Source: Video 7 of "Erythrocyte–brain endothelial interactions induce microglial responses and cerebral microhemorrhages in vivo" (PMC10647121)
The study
The authors take red blood cells from donor FVB/NJ mice, treat them with the oxidant t-BHP (to age them artificially) or with PBS as control, label them, inject them into the blood of adult male Tie2-GFP mice, and image them through a cranial window over the somatosensory cortex by two-photon microscopy, under isoflurane.

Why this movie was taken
It is one of the close-up recordings of capillaries, here 4 h after injection of t-BHP-treated cells. Other movies show PBS-treated cells, and Video 8 shows the same site at 24 h. Green is GFP in the vessel endothelium; red is PKH26 on the injected red blood cells, so the mouse's own red cells are unlabelled. Single panel, both colours merged. High-resolution imaging was at 32 frames per second, for 3-5 min per site; the time step of this file is not stated. No clock or scale bar is visible.

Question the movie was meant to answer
How do the injected, t-BHP-treated red blood cells behave in brain capillaries 4 h after injection?

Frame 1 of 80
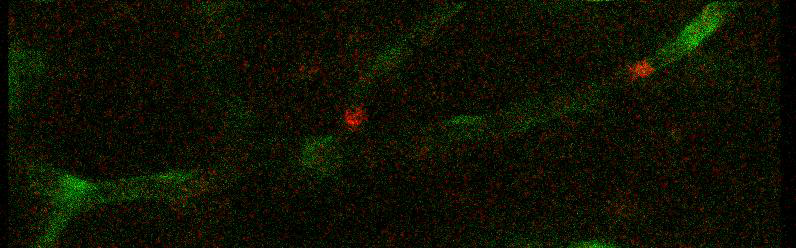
Cortical capillaries are tubes of thin endothelial cells whose lumens, in mouse cortex, are only about 2-5 µm wide (PMC10503221), so red cells must fold and squeeze through in single file to deliver oxygen. Here the endothelium carries Tie2-driven GFP, which outlines several capillary segments and a branch point; the brightest patches, at the branch and along the far segment, are probably thicker endothelial cell bodies. A rounded profile near the middle of the field is probably a vessel seen end-on. The segments fade where the vessels leave the focal plane, so a gap need not mean a break in the vessel.

The donor red cells carry PKH26 in their membranes, while the host's own cells pass unseen. In other work, t-BHP makes red cells less deformable (PMC11820542) and exposes phosphatidylserine, which prompts brain endothelial cells to take them up (PMC8365766). The test is whether such cells, 4 h after injection, still pass through capillaries or lodge there.

Two compact PKH26-labelled bodies are distinct now: one at the dim lower end of the central capillary, the other within the long capillary, beside its bright endothelial segment. Each is about as wide as the vessel, as expected of single red cells. Their rounded, unsmeared outlines hint at slow or arrested cells, but one frame cannot separate lodging from transit, nor show whether they lie inside the lumen or in the wall.

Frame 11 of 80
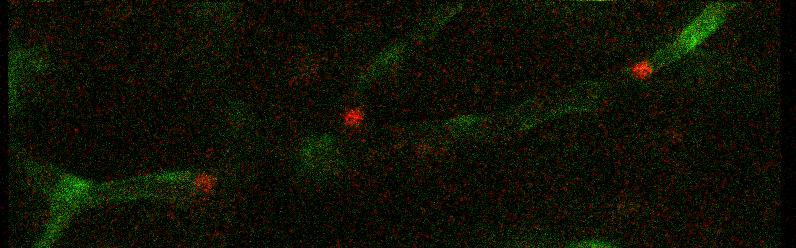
The two treated red cells seen at the start are arrested, while a third is carried through this plane. Both the cell at the lower end of the central capillary and the one beside the bright endothelial segment hold the same place throughout, which favours lodging over slow transit, at least over this short stretch.

The third donor cell first shows inside the rounded endothelial profile (frame 4). It leaves on the side facing the branched capillary, dims for a few frames, and brightens again as it enters that capillary's visible end. These sightings fall on one curved line and advance in one direction by about half to one and a half cell widths per frame, so they are most simply one cell. The rounded profile is then probably a vessel rising end-on, which feeds the branched capillary through a stretch lying out of focus.

So this bed is still perfused, and treatment has not immobilised every cell. Oxidation-induced stiffness or adhesion to endothelium could hold the two arrested cells; the images cannot say which.

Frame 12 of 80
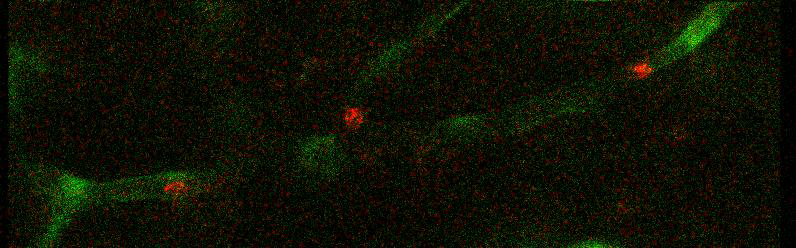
The third donor red cell is travelling through the branched capillary toward the branch point. Between these two frames it advances by roughly one and a half cell widths from the vessel's visible end, supporting the earlier reading that the sightings there were one moving cell. It now sits below the brighter GFP-labelled wall, within the vessel outline, which fits a cell carried in the lumen by plasma flow.

Its PKH26 profile has gone from compact to elongated along the vessel. The cell may be folding or tilting to fit, which would mean the oxidant left it some deformability, but motion during the scan could also stretch it.

The two lodged cells do not shift while this one moves, so tissue motion cannot explain the advance. Cells from the same treated batch thus behave differently, perhaps because oxidative damage varies between cells or because local vessel width and flow differ.

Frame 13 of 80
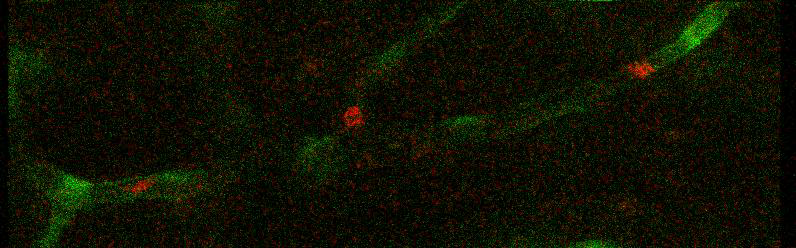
Flow keeps carrying the third donor red cell along the branched capillary, and it is now close to the branch point. It has advanced by about one and a half cell lengths again, much like the previous step, so there is no sign of it catching on the wall. GFP-labelled endothelium now flanks it on both sides, which strengthens the case that it is inside the lumen.

The cell is still elongated and lies obliquely, its leading end toward the lower wall. A tilted or folded disc would look like this, although motion during the scan can also slant a profile. If successive frames are 1/32 s apart and the capillary is about 5 µm wide, the speed is roughly 0.2-0.3 mm/s, within the range reported for cortical capillaries; the true time step is unknown.

The other two donor cells remain lodged, so arrest is not the fate of every treated cell here.

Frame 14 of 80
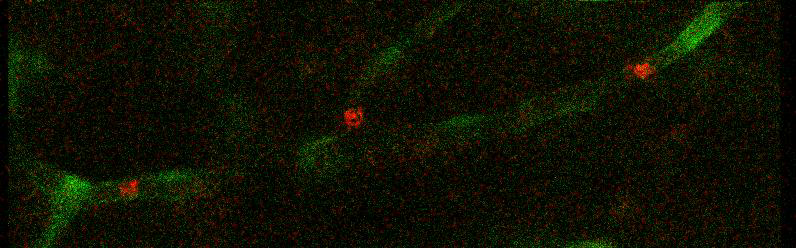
The third donor red cell is slowing as it nears the branch point. It moves only about half a cell length further, against roughly one and a half in each of the two previous steps. It made an equally short step just before entering this stretch (frames 10-11), so its pace varies along the vessel and this slowing need not mean that the wall is catching it. At 1/32 s per frame, the speed would now be near 0.1 mm/s, though the time step remains unknown.

Its PKH26 profile has also changed from a slanted streak to a compact block spanning most of the lumen. The cell may have turned or bunched up across the vessel, where closer wall contact would raise drag. Alternatively, slower travel smears the profile less, so some of the earlier elongation may not have been true folding.

The slowing could be a momentary dip in local flow, common in capillaries, resistance from an unlabelled cell ahead, or a stiff cell meeting a narrowing. One short step cannot show arrest. The two lodged cells hold their places.

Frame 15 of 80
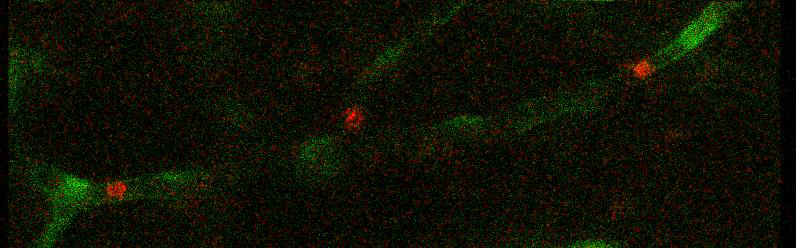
The third donor red cell is still advancing toward the branch point, so its slowdown is not an arrest. It covers about two-thirds of a cell width, similar to the last step and well below the two faster ones before. That the lower speed lasts for a second step makes a one-frame timing quirk less likely, and points to a real drop in local flow or added drag on the cell.

The PKH26 profile is now rounder and nearly fills the space between the GFP-labelled walls. The cell may be turning or re-forming as it moves, though at this signal level its fine shape is uncertain. Capillary flow divides or merges at a junction, so red cells commonly change speed there; a stiffened, oxidised membrane could add resistance, but an unlabelled host cell ahead would look the same.

The two lodged cells stay put, with only noise-level changes in outline.

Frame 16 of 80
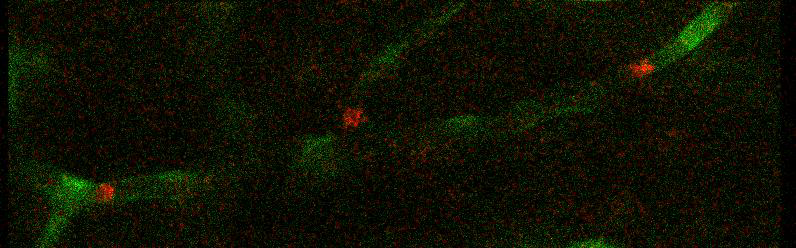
The third donor red cell has reached the mouth of the branch point, still creeping forward rather than stopping. It advances by a little over half a cell width, a third consecutive step at about this pace, so the slow phase looks like sustained low speed rather than a progressive slide into arrest. Its leading edge now lies against the brightly GFP-labelled endothelium of the junction.

The cell stays compact and about as wide as the space between the walls, so it probably fills most of the lumen, with only a thin plasma layer to lubricate it. In such a snug fit, a stiff membrane would raise drag. A steady pace would equally fit slow flow in this segment, with the cell simply carried along, and unlabelled host cells ahead could set that pace.

The two lodged cells remain in place; their outlines vary only within the noise. Whether the junction lets this cell through is not yet shown.

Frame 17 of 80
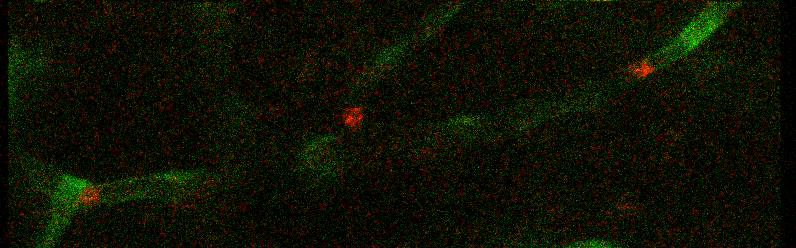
The third donor red cell is entering the branch point, so the mouth of the junction has not stopped it. It advances by about four-fifths of a cell width, slightly more than in the previous step, which argues against a cell progressively jamming as it meets the junction. Its leading part now overlaps the strongly GFP-labelled endothelium. The simplest reading is that the cell lies in the lumen with junction wall above or below it in the optical section, rather than crossing the wall.

The cell's path tilts slightly toward the lower daughter segment, but one step does not show which arm it will take. Its PKH26 signal is dimmer and more diffuse, probably because the cell is turning or leaving best focus as the vessel changes depth; loss of label is unlikely this fast.

The two lodged cells hold their places, so passage and arrest still coexist among the treated cells here.

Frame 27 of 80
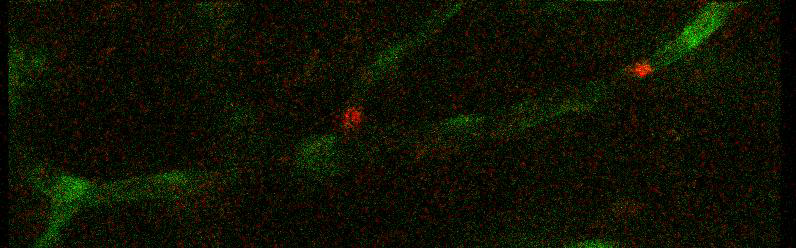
The third donor red cell clears the branch point and leaves the focal plane, so this treated cell passes the junction without lodging. A diffuse PKH26 patch appears in the dimmer upper arm, a little over two cell widths beyond its last position. The patch then fades almost in place and is gone, while the GFP-labelled junction remains clear of label. If this is the same cell, it took the upper arm, and the earlier hint that it was heading for the lower segment was wrong.

Its average pace through the junction was faster than during the slow approach, which argues against firm adhesion at the mouth. The fading probably means that this arm dips in depth; rapid loss of PKH26 or cell rupture is much less likely.

The two other donor cells have still not moved, including the one in the long capillary. They are stably arrested over this stretch, whether by stiffness, adhesion or locally stalled flow.

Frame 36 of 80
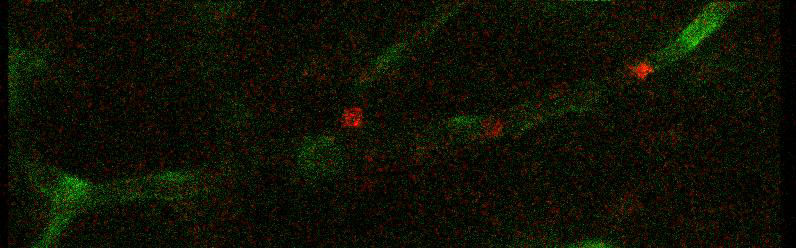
Blood is flowing in the long capillary, because another treated red cell comes up into this plane and is carried along it. Its PKH26 signal appears faintly inside the rounded endothelial profile (frame 31), passes the mouth of the central capillary, slips under the GFP-labelled wall patch and emerges beyond it. The third cell left the same profile in the opposite direction, so this is probably a feeding vessel seen end-on that splits its blood between the two capillaries.

The new cell covers roughly one to two cell widths per frame, slowest midway and fast again in the last step. Pulsing flow or unlabelled host cells ahead could make its pace vary.

At frame 32 it passes about one cell width from the central lodged cell, which does not move. That cell sits where the central capillary appears to open off the long one, so blood can bypass it, and stalled flow within its own branch could still hold it. The other lodged cell is about seven cell widths ahead, in a narrower tube beyond the broad part of the long capillary. Whether the traveller can enter that tube is untested.

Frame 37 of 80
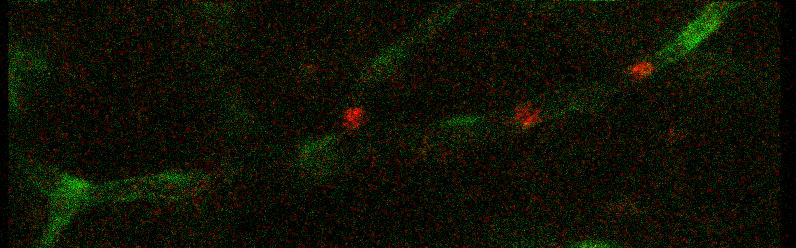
The newly arriving donor red cell is still carried along the long capillary toward the lodged one, at close to its previous pace. It advances by a little over one and a half cell widths, so nothing clearly holds it back yet, and roughly six cell widths now separate the two.

The moving cell has left the GFP-labelled wall patch and crossed into the dim gap before the next visible stretch. Its path lines up with that stretch, which supports the two segments being one continuous tube that merely drifts in depth. Its PKH26 signal is brighter and its profile broad and rounded, probably because the cell has risen into focus or turned; new labelling or swelling is unlikely this fast.

This flow does not yet tell whether the arrested cell plugs its vessel. The broad tube ends in a flared wall short of that cell, and only a narrower, dimmer tube runs on to it, so a branch may leave at the flare and carry the blood elsewhere. Both lodged cells hold their positions.

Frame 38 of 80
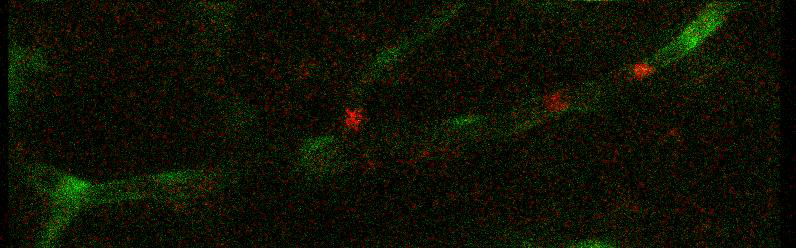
The newly arriving donor red cell has entered the next stretch of the long capillary and is still being carried toward the lodged cell. It advances by about one and a half cell widths, nearly the same as in the last step, so there is no sign of braking. About four cell widths now separate the two.

The cell lies just above a thin GFP-labelled line that is probably the lower vessel wall, and it follows the slope of this stretch. This supports a position in the lumen of the broad tube. Its PKH26 signal is dimmer and more compact than before, probably because it has turned or drifted from best focus.

Plasma must still be moving this far along, so if the lodged cell plugs the narrow tube beyond, blood must have an exit before it. The flared end of the broad tube, still ahead, is a likely place for one. Both arrested cells hold their places, and whether the traveller can pass remains untested.

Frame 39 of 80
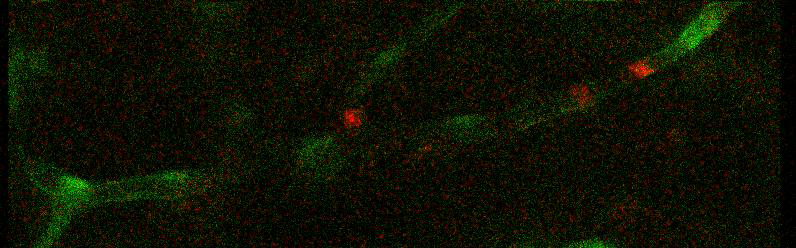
Flow is still carrying the donor red cell toward the lodged one, but its pace is easing. It advances by about one and a quarter cell widths, against nearly two when it emerged from the wall patch, and each of the last three steps was a little shorter than the one before. About three cell widths, centre to centre, now separate the two cells.

The traveller has come close to the flared end of the broad tube. Flow commonly slows where a vessel divides or widens, a dive in depth would shorten the visible step, and resistance from the narrower tube or from unlabelled cells ahead would look the same. The decline is modest beside the swings in its speed earlier, so it is weak evidence of braking by the lodged cell.

The cell remains just above the thin GFP-labelled wall line, following its slope. Its PKH26 profile is dimmer and uneven, perhaps because it is turning or drifting out of focus, but noise prevents any reading of membrane shape. Both arrested cells hold their places.

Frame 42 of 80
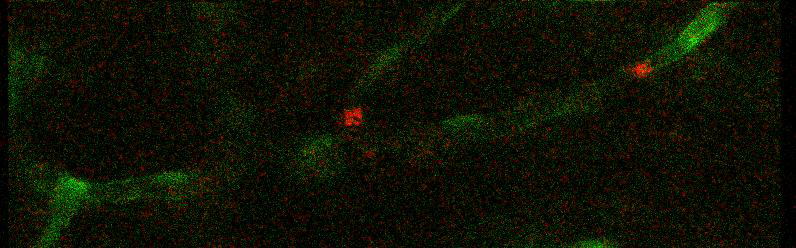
The travelling donor red cell drops out of the focal plane just short of the lodged cell, near the flared end of the broad tube. It was about three cell widths away, then its PKH26 signal is gone within a single frame and does not clearly return over the next two. The lodged cell neither shifts nor clearly brightens or widens, so there is no visible collision, stacking or dislodgement.

A jam behind the lodged cell should have left a stationary label there, and passing that cell to leave the view would have needed a sudden, several-fold speed-up. The simplest guess is that the traveller left through a branch that dives at the flare, while the lodged cell sits in the narrower tube beyond. At the same site 24 h after injection (Video 8), a donor cell runs along this capillary and vanishes just to one side of the narrow tube, which fits such an exit.

Both arrested cells hold their places. Their arrest outlasts another cell's transit nearby, but that transit no longer argues against a complete plug; the cause of arrest remains open.

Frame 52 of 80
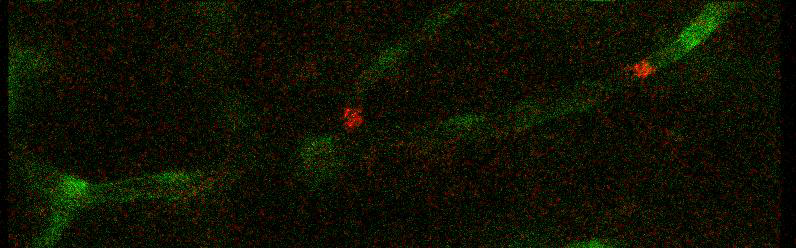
The two treated red cells remain arrested, and no other donor cell makes a clear transit through this plane. Both hold their positions within a few per cent of a cell width, and their PKH26 profiles change only in grain, so there is no sign of rolling, dislodgement or break-up. The traveller that vanished near the cell in the long capillary does not reappear on either side of it, so a queue of labelled cells in this plane still finds no support.

The quiet spell does not show that flow has stopped: donor cells are probably a small minority, and unlabelled host cells could be passing unseen.

If these frames are 1/32 s apart, the arrest so far spans only about 1.6 s. In other work, most individual capillary stalls in mouse cortex last less than 8 s and then clear (PMC10495839), so this could be either a temporary stall or lasting adhesion.

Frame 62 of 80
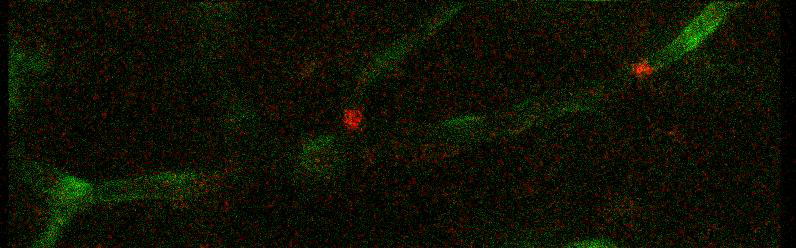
Both treated red cells stay arrested, and again no other donor cell makes a clear transit through this plane. Neither cell creeps or rolls along its vessel. The central cell's PKH26 outline changes only in grain from moment to moment, returning to the same compact shape, so there is no evidence of gradual squeezing, fragmentation or engulfment. A cell held this still, without even the back-and-forth shifts that pulsing flow might cause, is probably firmly wedged or attached, or sits where flow is negligible.

The two sites look alike. The central cell sits at the mouth of its capillary where this opens off the long one, and the other sits in the narrower tube beyond the broad part of the long capillary. Each narrow tube is little wider than the cell in it, while the broad channels that carried the travelling cells are wider. No labelled cell has been seen moving along either narrow tube, so a local stall is plausible at both. Contact with the wall is not resolved at either.

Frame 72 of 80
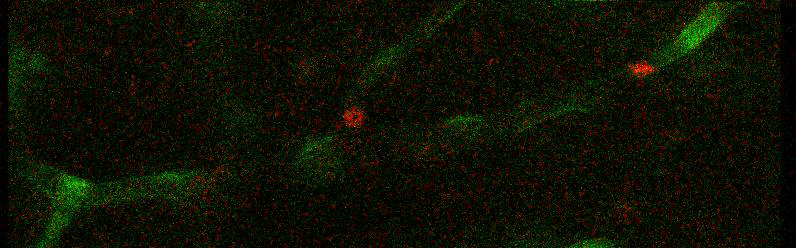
Both treated red cells remain arrested, with no net movement along their vessels and no clear transit by another donor cell in this plane. Faint patches along the dim lower stretch of the long capillary stay in the same places and at nearly the same brightness as at the start, so they are probably autofluorescence or label out of focus, and not passing cells.

The central cell now looks roundish with a dimmer middle, as a membrane dye could produce in a spherical or face-on disc-shaped cell. Because its texture changes from frame to frame, this is not evidence of a shape change. A compact, rounded profile would suit a stiffened cell, yet a normal red cell seen face-on could look similar.

If frames are 1/32 s apart, the arrest has now lasted about 2.2 s. That extends the hold without separating a passing stall from lasting adhesion. In the paper's control recording at 1 h (Video 1), a PBS-treated cell also sits still at a capillary branch for 60 frames before leaving, so a hold this short cannot be assigned to oxidation.

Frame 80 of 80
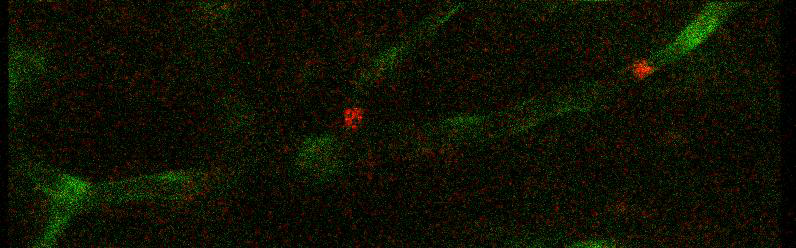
Both treated red cells end the movie where they began, still arrested. The long capillary shows at most a faint trace of further traffic: a weak PKH26 patch lies on its path at frame 74 and another about three cell widths further along at frame 75, as a donor cell passing out of focus might give, but it is too dim to be sure. The cell beside the bright endothelial segment looks broader, then compact, then broader again without shifting, so this is scan noise and not squeezing or rolling. The central cell's dimmer middle breaks into several dark spots and changes between frames, which weakens my earlier reading of a spherical or face-on disc.

Over the whole movie, the treated cells behave in two ways: at least two travel through the broader capillaries, one of them past a branch point, while two stay lodged in narrower ones. Stiffening, adhesion to endothelium or a local stall could each hold the lodged cells, and their position inside or outside the lumen is unresolved. At 1/32 s per frame the hold is only about 2.5 s, and a PBS-treated cell in the control recording (Video 1) held still nearly as long before leaving. Whether arrest lasts longer or is commoner after t-BHP needs longer records and counts.

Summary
Capillaries here are narrow endothelial tubes, outlined by Tie2-GFP, through which red cells normally pass in single file by deforming. PKH26 reveals only the donor cells, so host traffic is unseen. The treated cells behaved in two ways. Two were lodged from frame 1 to frame 80: one at the mouth of the central capillary, the other in a narrow tube beyond the broad part of the long capillary. Neither rolled, crept or came free. Around them, blood still flowed. A third cell appeared inside the rounded endothelial profile (frame 4), ran to the branched capillary (frames 9-11), slowed at frames 14-16, entered the junction at frame 17 and left through the upper arm (frames 18-20). A fourth came from the same profile (frame 31), passed about one cell width from the central lodged cell (frame 32), ran along the long capillary and vanished after frame 39, about three cell widths short of the other lodged cell. The profile is therefore probably a feeding vessel seen end-on that supplies both capillaries. At 1/32 s per frame, the whole record lasts about 2.5 s, but the true time step is not stated.

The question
This movie answers it partly. Four hours after injection, some treated cells still circulate through cortical capillaries (frames 4-20 and 31-39), while two remain arrested throughout (frames 1, 14, 36, 42 and 80). The arrest itself is clear over this stretch, and tissue motion cannot explain the transits, because the lodged cells kept their places as the others moved. The movie does not show whether the lodged cells are in the lumen, stuck to its wall, or within or beyond the endothelium. It shows neither their arrival nor their fate; according to the paper's caption for Video 8, one of the two stalls had cleared at 24 h and the other persisted. It cannot attribute arrest to oxidation: in the PBS recording at 1 h (Video 1), a cell held still at a branch for 60 of 80 frames and then left. One field gives no frequency.

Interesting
First, both lodged cells sit in tubes narrower than the channels that carried the travelling cells, and one sits at the mouth of a side branch. Stiffened cells might enter such branches and jam while flow bypasses them, so a plug need not stop the main channel. The narrower outlines are fairly clear, but only two cells were seen. A plasma dextran with a z-stack, and line scans on both sides of each lodged cell, would test it.

Second, the moving cells changed speed repeatedly. The third made short steps before the clear stretch and again before the branch point, then covered about two cell widths in one frame through the junction; the fourth also sped up and slowed. Pulsing flow, unlabelled cells ahead, changes in depth or stiffness-related drag could explain this. The fluctuation is clear, its cause unknown. Host cells seen as shadows in plasma dye, a recorded heartbeat and PBS-treated cells would help.

Third, the fourth cell vanished where the broad tube flares, probably into a diving branch. At 24 h (Video 8) a donor cell vanished beside the narrow tube at about the same place, which fits this guess. If so, that transit says nothing about whether the lodged cell is a complete plug. In other work, brain endothelial cells take up oxidised red cells that expose phosphatidylserine (PMC8365766), so uptake is another possible fate; blocking phosphatidylserine and later electron microscopy would test it.

